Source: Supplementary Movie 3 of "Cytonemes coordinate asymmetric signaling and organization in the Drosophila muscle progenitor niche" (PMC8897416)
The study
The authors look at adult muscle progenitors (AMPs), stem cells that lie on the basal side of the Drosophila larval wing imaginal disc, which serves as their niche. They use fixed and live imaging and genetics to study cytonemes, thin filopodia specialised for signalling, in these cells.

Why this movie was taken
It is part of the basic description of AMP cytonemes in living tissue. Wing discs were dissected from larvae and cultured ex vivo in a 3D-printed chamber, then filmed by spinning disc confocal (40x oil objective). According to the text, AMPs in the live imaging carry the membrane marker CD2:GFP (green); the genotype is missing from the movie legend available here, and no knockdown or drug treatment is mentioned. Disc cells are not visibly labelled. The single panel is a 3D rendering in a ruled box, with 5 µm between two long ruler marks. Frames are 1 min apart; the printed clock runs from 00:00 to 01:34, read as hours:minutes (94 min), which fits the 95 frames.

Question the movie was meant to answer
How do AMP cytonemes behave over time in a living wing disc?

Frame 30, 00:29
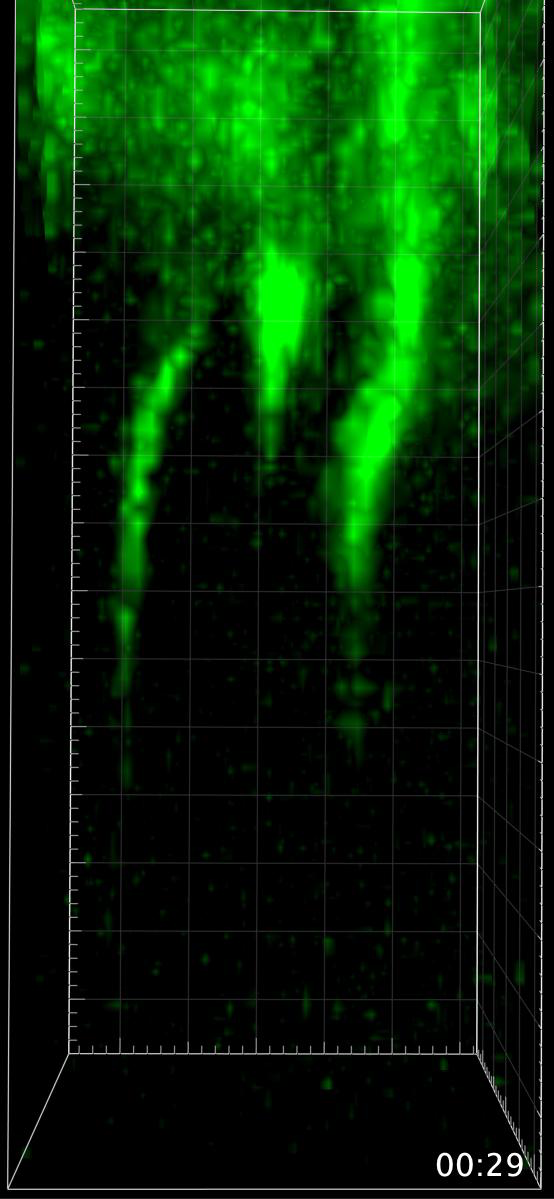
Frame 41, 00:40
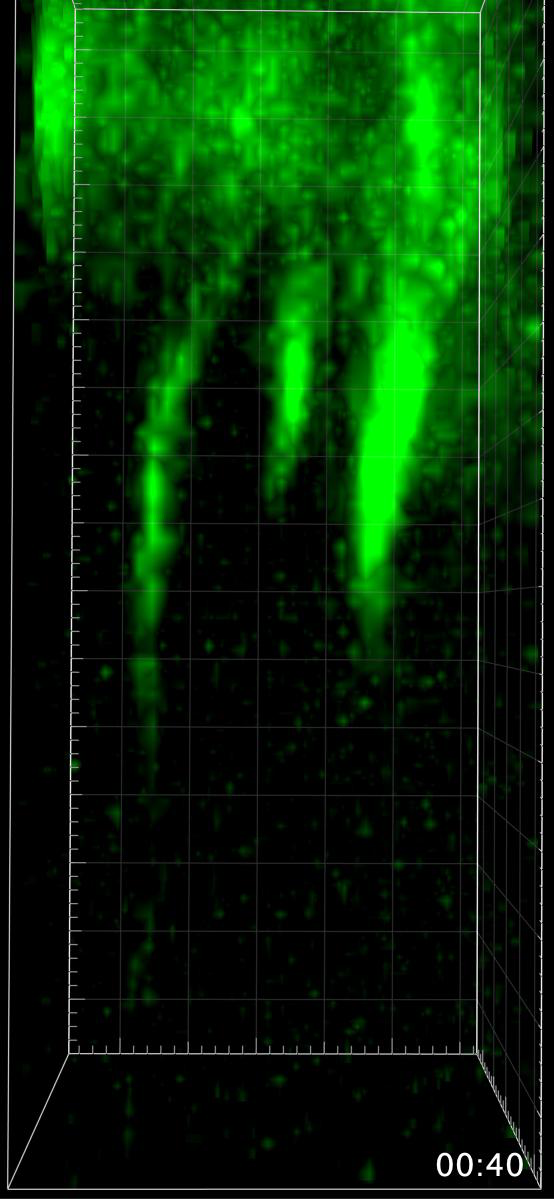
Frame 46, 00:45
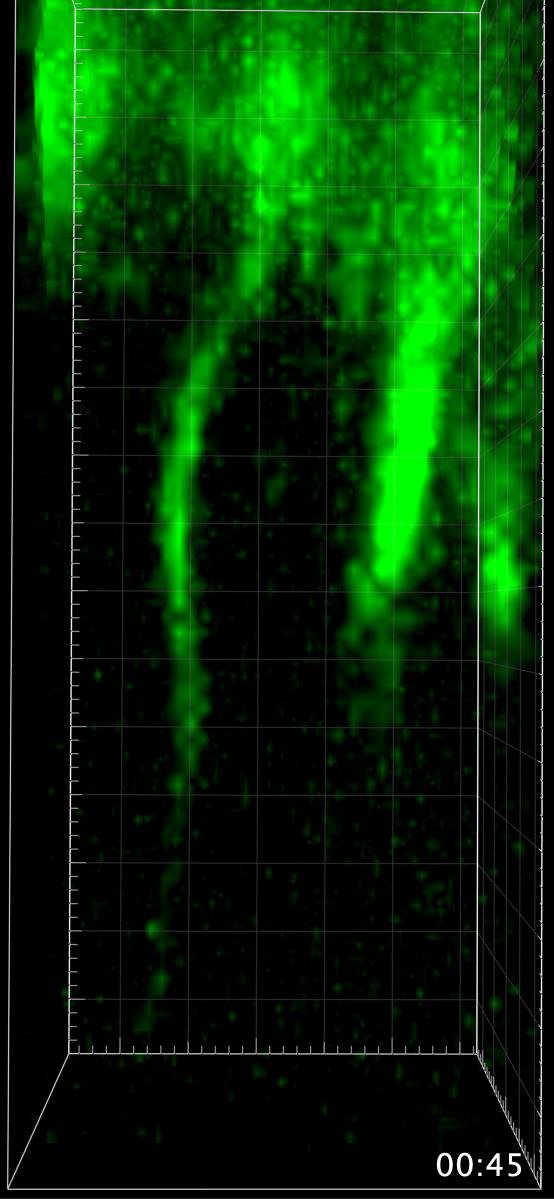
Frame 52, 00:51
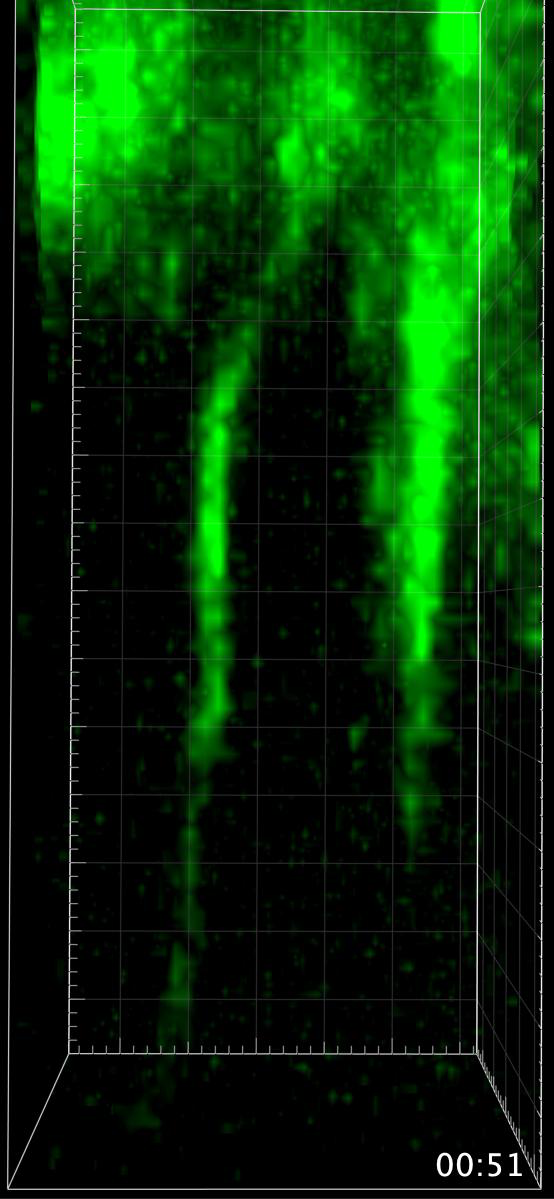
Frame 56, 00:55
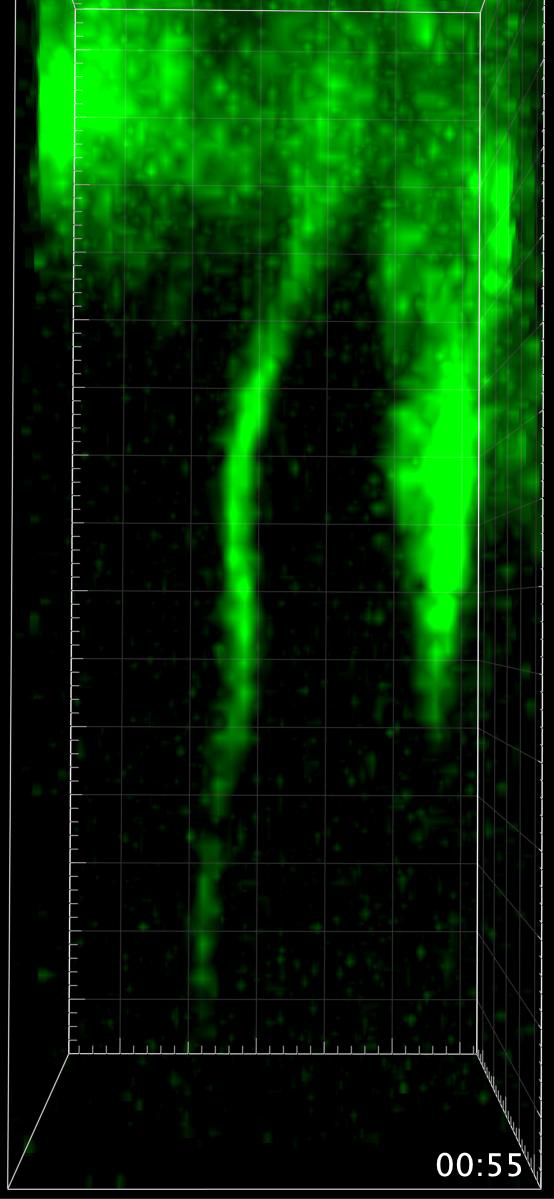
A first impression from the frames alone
The tip's first stopping place seems to become a lasting node with a calibre step, a kink and later a bead. Seen: at about 00:29-00:37 the main tip pauses at one reach, and the thread then appears beyond it. From about 00:42 to 01:09 the thick-to-thin transition and a sideways kink stay at nearly that distance along the growth axis, while the process is carried sideways. The step smooths out at about 01:12-01:13 and returns near the same level by 01:17. A bend and bead lie close to this level at 01:22-01:34. My notes described membrane spreading outward along the shaft; a largely stationary step is a different reading. Established: cytonemes signal at direct membrane contacts. Inference: the former tip may have made a side contact or adhesion on a disc cell or matrix, from which a thinner filopodium continued. One cytoneme could then have several contact sites. Alternatives are a bundle whose members end there, a crossing of two processes, or the place where the process tilts in depth.

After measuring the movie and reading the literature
A bend that lasts in a growing cytoneme
In the one process that could be followed, a muscle stem cell's thin signalling extension keeps a bend at about the same depth for roughly half an hour, but a faint thread already ran past the tip's supposed stopping place, and the movie cannot show whether the bend is a contact point.

The tests that would decide this come first: a label on disc membranes, a contact reporter, and 3D tracing in raw stacks. None can be run on this movie, and everything below is one process in one rendered view.

The question was whether the place where this cytoneme's tip first stopped became a lasting node with a calibre step, a kink and later a bead. I traced the process in all 95 frames and repeated the key measures with local background and bootstrapping.

The kink is real. In 5 of 5 six-frame windows from frame 48 to 77 the process bends to the same side, with median depths within 2.1 µm, while that part is carried sideways by about 3 µm. A sharp fall in brightness is also real around frames 48-53, with little saturation, near where the tip seemed to end at frames 33-41.

Three results speak against a node born from a stopped tip. The thread did not wait for the pause: averaged frames show faint signal beyond the supposed stop in 4 of 5 depth bands at frames 27-29 and 5 of 5 at 30-31, against 0 of 5 before frame 19. The step is not fixed: its bootstrapped position wanders from window to window, and the half-brightness level shifts outward from 22.8 to 27.3 µm between frames 36 and 54. When the step is sharpest it lies 2.6 µm from the kink.

Some results go against my own reading. After frame 54 the outward shift is confounded by saturation and by advance of the AMP layer. The steepest drop does not move steadily outward. Step and kink come within 1.0 µm at frames 66-71. A second curvature measure keeps the bend to frame 94 where the first does not.

I favour a thin leading filopodium in a bent track that is later filled, by its own membrane or by other cytonemes in the same gap (50%); the paper shows several AMP cytonemes sharing one intercellular space. An adhesion at the former tip gets 15%. The other movies cannot test persistence: Movie 2 is too short, Movie 4 does not resolve single processes, Movie 1 has no time series.

The source paper describes no such node in the passages read, though Supplementary Fig. 2C plots cytonemes that plateau and then extend. A second extension from a former tip, leaving a bend with adhesion proteins, is known in cultured cells. What is left is modest: one bend that lasts about half an hour, cause unknown.

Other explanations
1. Former tip became an adhesion or side contact from which a thinner filopodium continued (first reader), about 15%. For: steepest drop at f48-53 (y 762) is close to the apparent tip at f33-41 (y 727-746 at a fixed threshold); the kink lasts; step and kink come within 1.0 µm at f66-71. Against: thread already beyond at f27-31; step not fixed; step and kink 2.6 µm apart when the step is sharpest. The needed tests, a contact reporter and a disc marker, are absent.
2. A bundle member ending at the step, without adhesion: included in the best explanation, not separable from widening.
3. Rendering or display effect (saturation, rising gain, tilt in depth) as the main cause of the step, about 15%. For: background mean rises from 0.3 to 9.9 and the shaft saturates late; noise on the right falls from 6.1 to 2.4 with y, though a neighbouring process lies there. Against: f48-53 step present with little saturation; noise on the left shows no drop near y 760. Tilt cannot be tested from one view.
4. Actin twist or buckling giving the bend, about 10%. For: known in other filopodia (PMC8960877). Against: the bend keeps its side and depth for about 30 min; inference only.

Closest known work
Nearest: PMC5651867 (passages opened). In COS7 cells with myosin X, filopodia slow, then a second extension starts from the former tip in a new direction, leaving a bend with integrin-β1, vinculin and Arp2/3. Same: bend partway along, further growth. Differs: culture on collagen-coated glass, segments of about 2.4 µm, adhesion markers present; here no marker, and the pause-first order is not supported. Left as new: only that a bend can last about 30 min in one AMP cytoneme in tissue.
PMC5565369 (passages opened): wing-disc Hedgehog cytonemes contact each other at sites along their lengths; no time course of a former tip becoming a contact.
PMC4167701 (passages opened): filopodial tip and shaft adhesions mature while non-adherent distal parts bend and move; fibroblasts.
PMC8960877 (passages opened): actin twist and buckling bend filopodia; cultured cells.
PMC4423120 (passages opened): myoblast cytonemes with GRASP contacts and moving receptor puncta; no calibre node in the passages read.
PMC8897416 (source): shared gaps, tip contacts.

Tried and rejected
Two-level fit to saturated profiles: mostly worse than a straight line, not used. Fixed-threshold levels: confounded by rising brightness. A check: its background window contained a neighbouring process and gave negative values; intensities discarded, only saturation fractions kept; redone with local flanks. Movie 2 width table: rows include the AMP mass on the left, so it is withdrawn as evidence that a thick part advances. Early kink positions (before f48) are loose and before f40 partly fit noise beyond the tip. Claim that the step moves 8 µm outward: narrowed to f36-54, because later frames are saturated and the AMP edge also advances. Depth attenuation: by the mounting described, tips point towards the objective; not measured.

